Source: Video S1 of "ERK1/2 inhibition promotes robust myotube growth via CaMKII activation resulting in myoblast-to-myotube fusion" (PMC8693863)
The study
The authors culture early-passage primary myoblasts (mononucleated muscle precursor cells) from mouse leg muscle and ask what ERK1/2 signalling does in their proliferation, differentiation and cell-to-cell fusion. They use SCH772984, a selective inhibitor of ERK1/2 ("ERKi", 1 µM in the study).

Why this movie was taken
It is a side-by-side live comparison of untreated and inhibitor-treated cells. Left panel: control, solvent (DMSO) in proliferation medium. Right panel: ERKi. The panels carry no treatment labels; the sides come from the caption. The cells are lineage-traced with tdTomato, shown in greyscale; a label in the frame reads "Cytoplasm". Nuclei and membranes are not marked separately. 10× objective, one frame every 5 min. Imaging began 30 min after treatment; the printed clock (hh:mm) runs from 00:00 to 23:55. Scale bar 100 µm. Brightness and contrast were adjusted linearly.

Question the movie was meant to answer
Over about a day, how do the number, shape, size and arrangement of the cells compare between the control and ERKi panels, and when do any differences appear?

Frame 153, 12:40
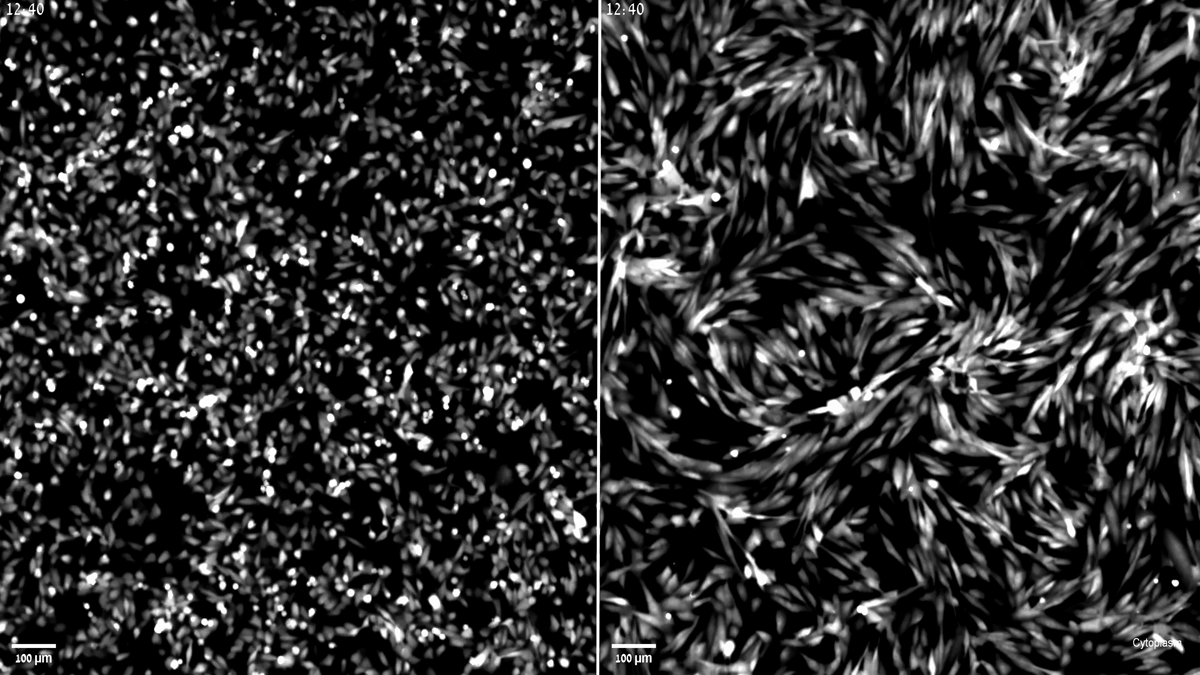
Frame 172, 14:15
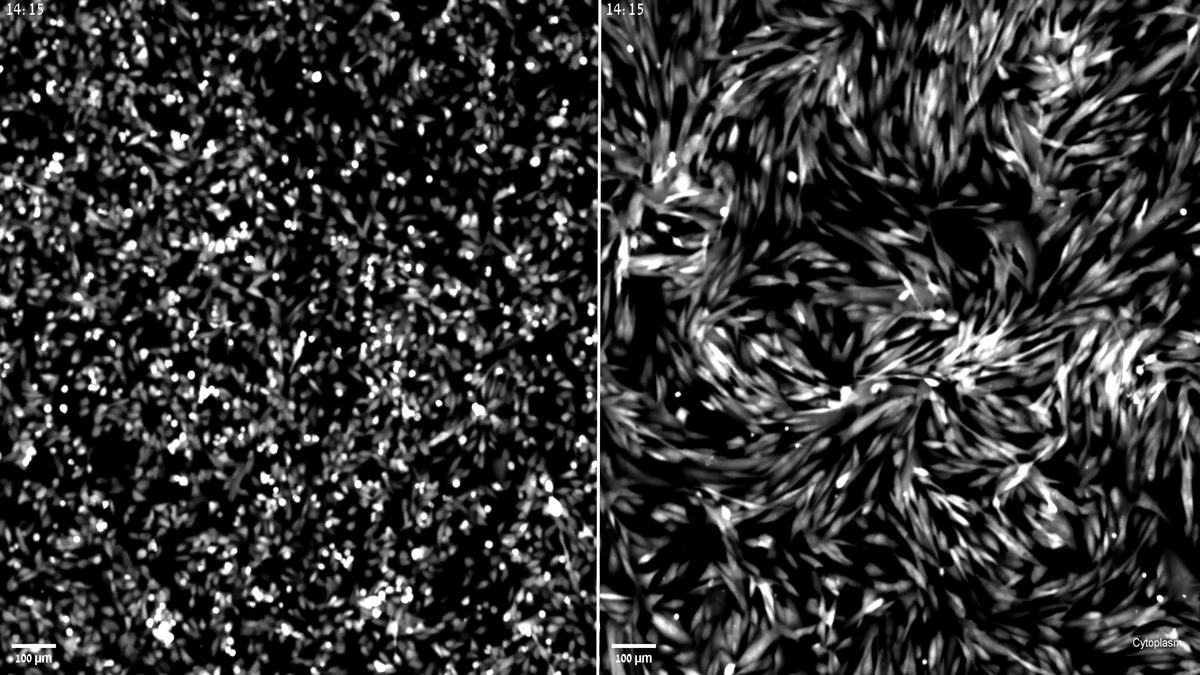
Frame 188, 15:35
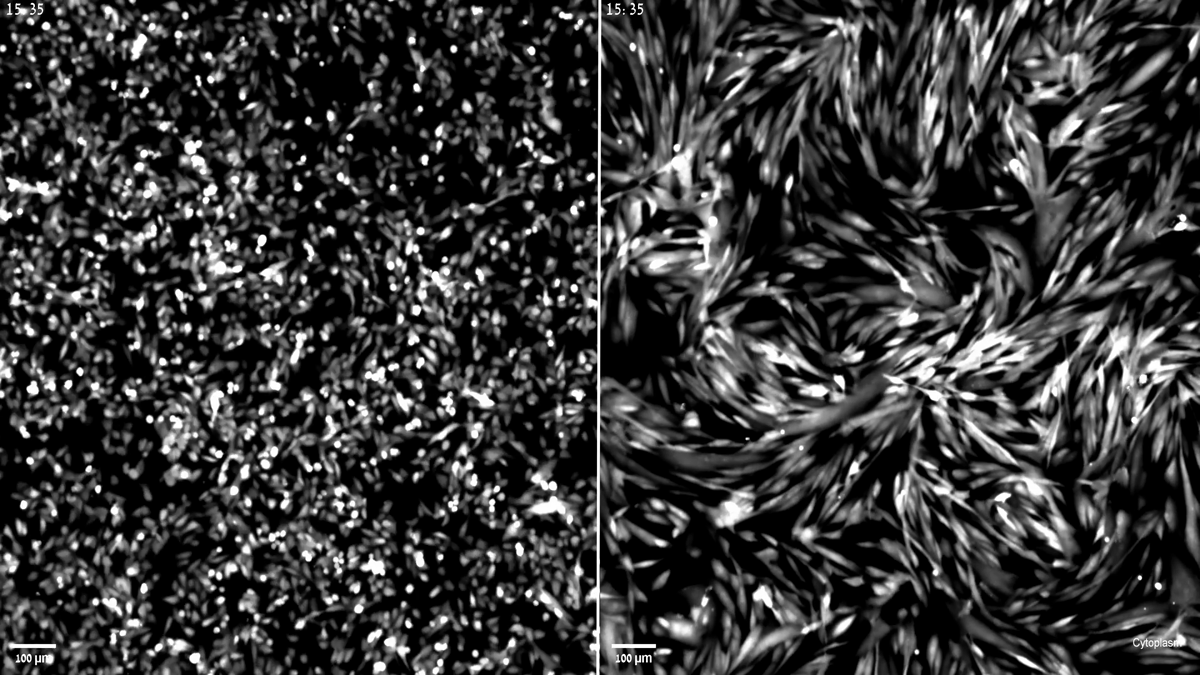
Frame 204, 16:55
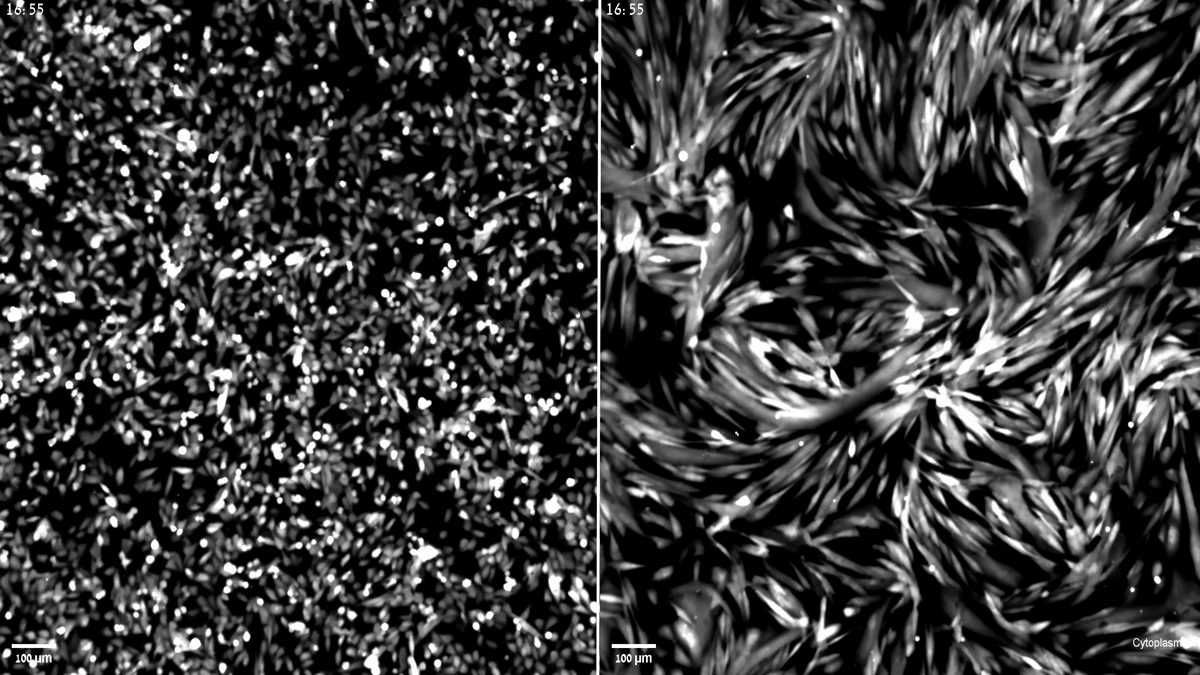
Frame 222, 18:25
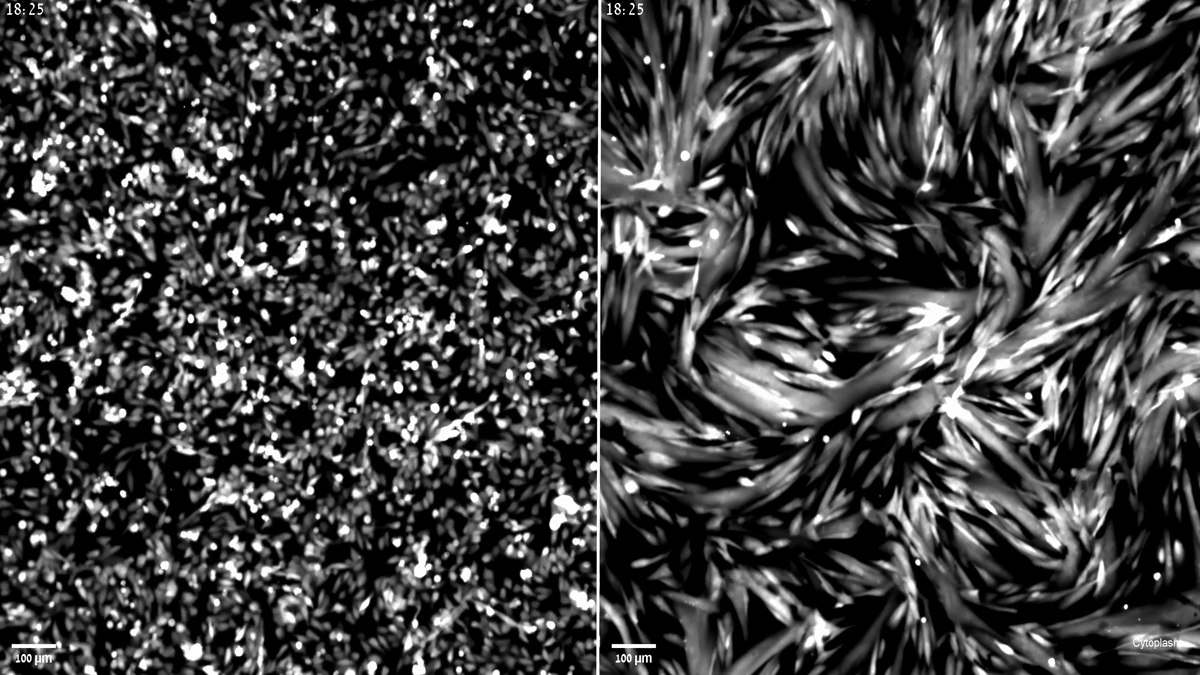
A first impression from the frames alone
Tubes form first on the rims of whorls while interiors stay as spindles. Seen twice: broad pale bodies replace spindles along the lower rim of the central whorl by 18:25 while its interior still holds separate spindles. The lower whorl gains a smooth rim by 21:10 but keeps compact spindles inside to 23:55. Inference: position in the alignment pattern, not only cell identity, may decide who fuses. Rim cells have long, parallel, lasting contacts and perhaps higher tension, while cells in the core are short of aligned partners or turning past one another. This offers a spatial explanation for the persistent spindles that the notes treat as possible reserve or incompetent cells.

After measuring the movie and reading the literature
Whorl rims show no clear fusion privilege
Muscle tubes do appear along the lower edge of one swirl of cells before its middle fuses, but in this single field they do not reliably form first on swirl edges; crowding and comet-shaped faults in cell alignment, a bias already published in 2026 for muscle cells without this drug, are the stronger leads.

When ERK1/2 is inhibited, primary mouse myoblasts elongate, align into swirls and fuse into tubes within a day. The first reader saw tubes outlining two swirls whose middles stayed as spindles, and proposed that place in the alignment pattern helps decide who fuses.

What could not be tested comes first: there is one field, no nuclear label, no stress or marker data, and no joint model of density, defects and rim position.

In 1 of the 2 named swirls the stated order is there. On the central whorl a pale body lies along the lower rim by 15:35 while the core is almost tube-free (0.18 against 0.02) and is broad by 18:25. Its upper rim lags as much as the core, and by 21:10 the core matches the rim. In the lower whorl a broad body crosses the interior at about 16:40-18:25, before the smooth rim seen at 21:10. Spindles do persist inside to the end.

Defining whorls from orientation at early frames, 0 of 15 rim-core tests reached p<0.05, while planted rims gave clear signals. Random ellipses match the named whorls. A strong rim rule at the 40-80 px radius tested is therefore unlikely in this field. A weak early one is not excluded: with centres from frame 172, 5 of 5 whorls leaned toward the rim at 15:35 and 17:00 (p about 0.065), and one orientation test did too (AUC 0.42, p 0.017).

Crowding predicted tubes in 3 of 4 foreground-only tests (AUC 0.57-0.67), not from 10:50. New tubes were enriched near +1/2 defects in 9 of 14 tests, none of them from the two earliest source frames, and near -1/2 defects in 0 of 14. Overlapping frames, and tubes bending the field, could produce the defect result, so it is suggestive.

The idea that position matters is already published. PMC13594122 reports, in primary myoblasts, fusion at the compressive heads of +1/2 defects, not explained by contact duration, density or myogenin pattern. That speaks against the proposed contact and tension mechanisms, though it did not test whorl rims. The source paper, in the text searched and Figs 1, 2, S1 and S2, has no position analysis; its other figures were not opened. The other movies cannot test whorls.

Persistent spindles could be slow, unlucky or incompetent cells. Several low-magnification ERKi fields with nuclear label and blind-scored fusion events would decide.

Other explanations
1. Rim versus core as such (first reader). For: central lower rim to 222; 5 of 5 whorls positive at 188 and 205 with centres from 172; azimuthal AUC 0.42. Against: 0 of 15 whorl tests and 0 of 10 ellipse tests significant; upper rim lags; lower whorl fuses inside first; late reversal. A weak early bias is not excluded; about 20%.
2. Selection: a tube-free patch edged by tubes is picked as a whorl. For: random ellipses give equal contrast. About 15% as the whole account.
3. Sparse core. Central core coverage 0.51 against 0.76 mid and lower rim and 0.67 upper rim at 172. Against: the lower-whorl core is denser than its lower rim, 0.68 against 0.49: 1 of 2 whorls. Part of the best explanation; not scored separately.
4. Longer contacts or higher tension at rims. Not measured here. PMC13594122 found no difference in speed or contact duration near defects, and compression at fusion sites, but did not test whorl rims. About 5%.
5. Cell identity (reserve cells, low myogenin). Not testable here. Source Fig 1E shows roughly 84% MYOG+ with ERKi; PMC13594122 reports homogeneous MyoG in its own cultures. May hold for the last spindles; about 10%.
6. Optical: bright cells hiding tubes. About 1.5% of ERKi pixels are saturated; small at most, but cells lying over tubes were not counted.

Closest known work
PMC13594122 (opened; Nat Commun 2026). Same: primary myoblasts as an active nematic; position in the alignment pattern biases fusion; fusion highest at heads of +1/2 defects and lowest near -1/2; MyoG homogeneous. Differs: chicken myoblasts for fusion mapping, no ERK inhibitor in the passages read, single fusion events (678 mapped, 3 movies), stress measured, no density effect at confluence. Left as new: only a possible extension to ERKi-treated mouse cells in a not-yet-full field, from 1 field, and an unproved rim-core delay in 1 of 2 named whorls.
PMC8693863 (source; opened): same movie, no spatial analysis found.
PMC11141631 and PMC7613732 (not opened, openings only): C2C12 myotube alignment on anisotropic substrates; early membrane tension and C2C12 fusion. Neither opening mentions whorls.

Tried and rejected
Azimuthal-order AUC (0.42-0.47): not used to decide because planted rims reach only 0.40; its one significant value (0.42, p 0.017) favours a rim and is counted against my reading. Reader's whorl centres: sign flips with a 20 px shift. Coherence, bend, splay: 0 of 18 tests significant, AUC 0.47-0.54, but no planted control was run for them. Raw coverage AUC (up to 0.76): partly circular, replaced by the foreground-only test. Raw defect enrichment 222-286 (0.637 against 0.388): tubes shape the field by then. Tissue flow: median 1.1-2.5 px, maximum 14.7 px per interval, by a coarse estimate. A check gave no output and was rerun as 34.

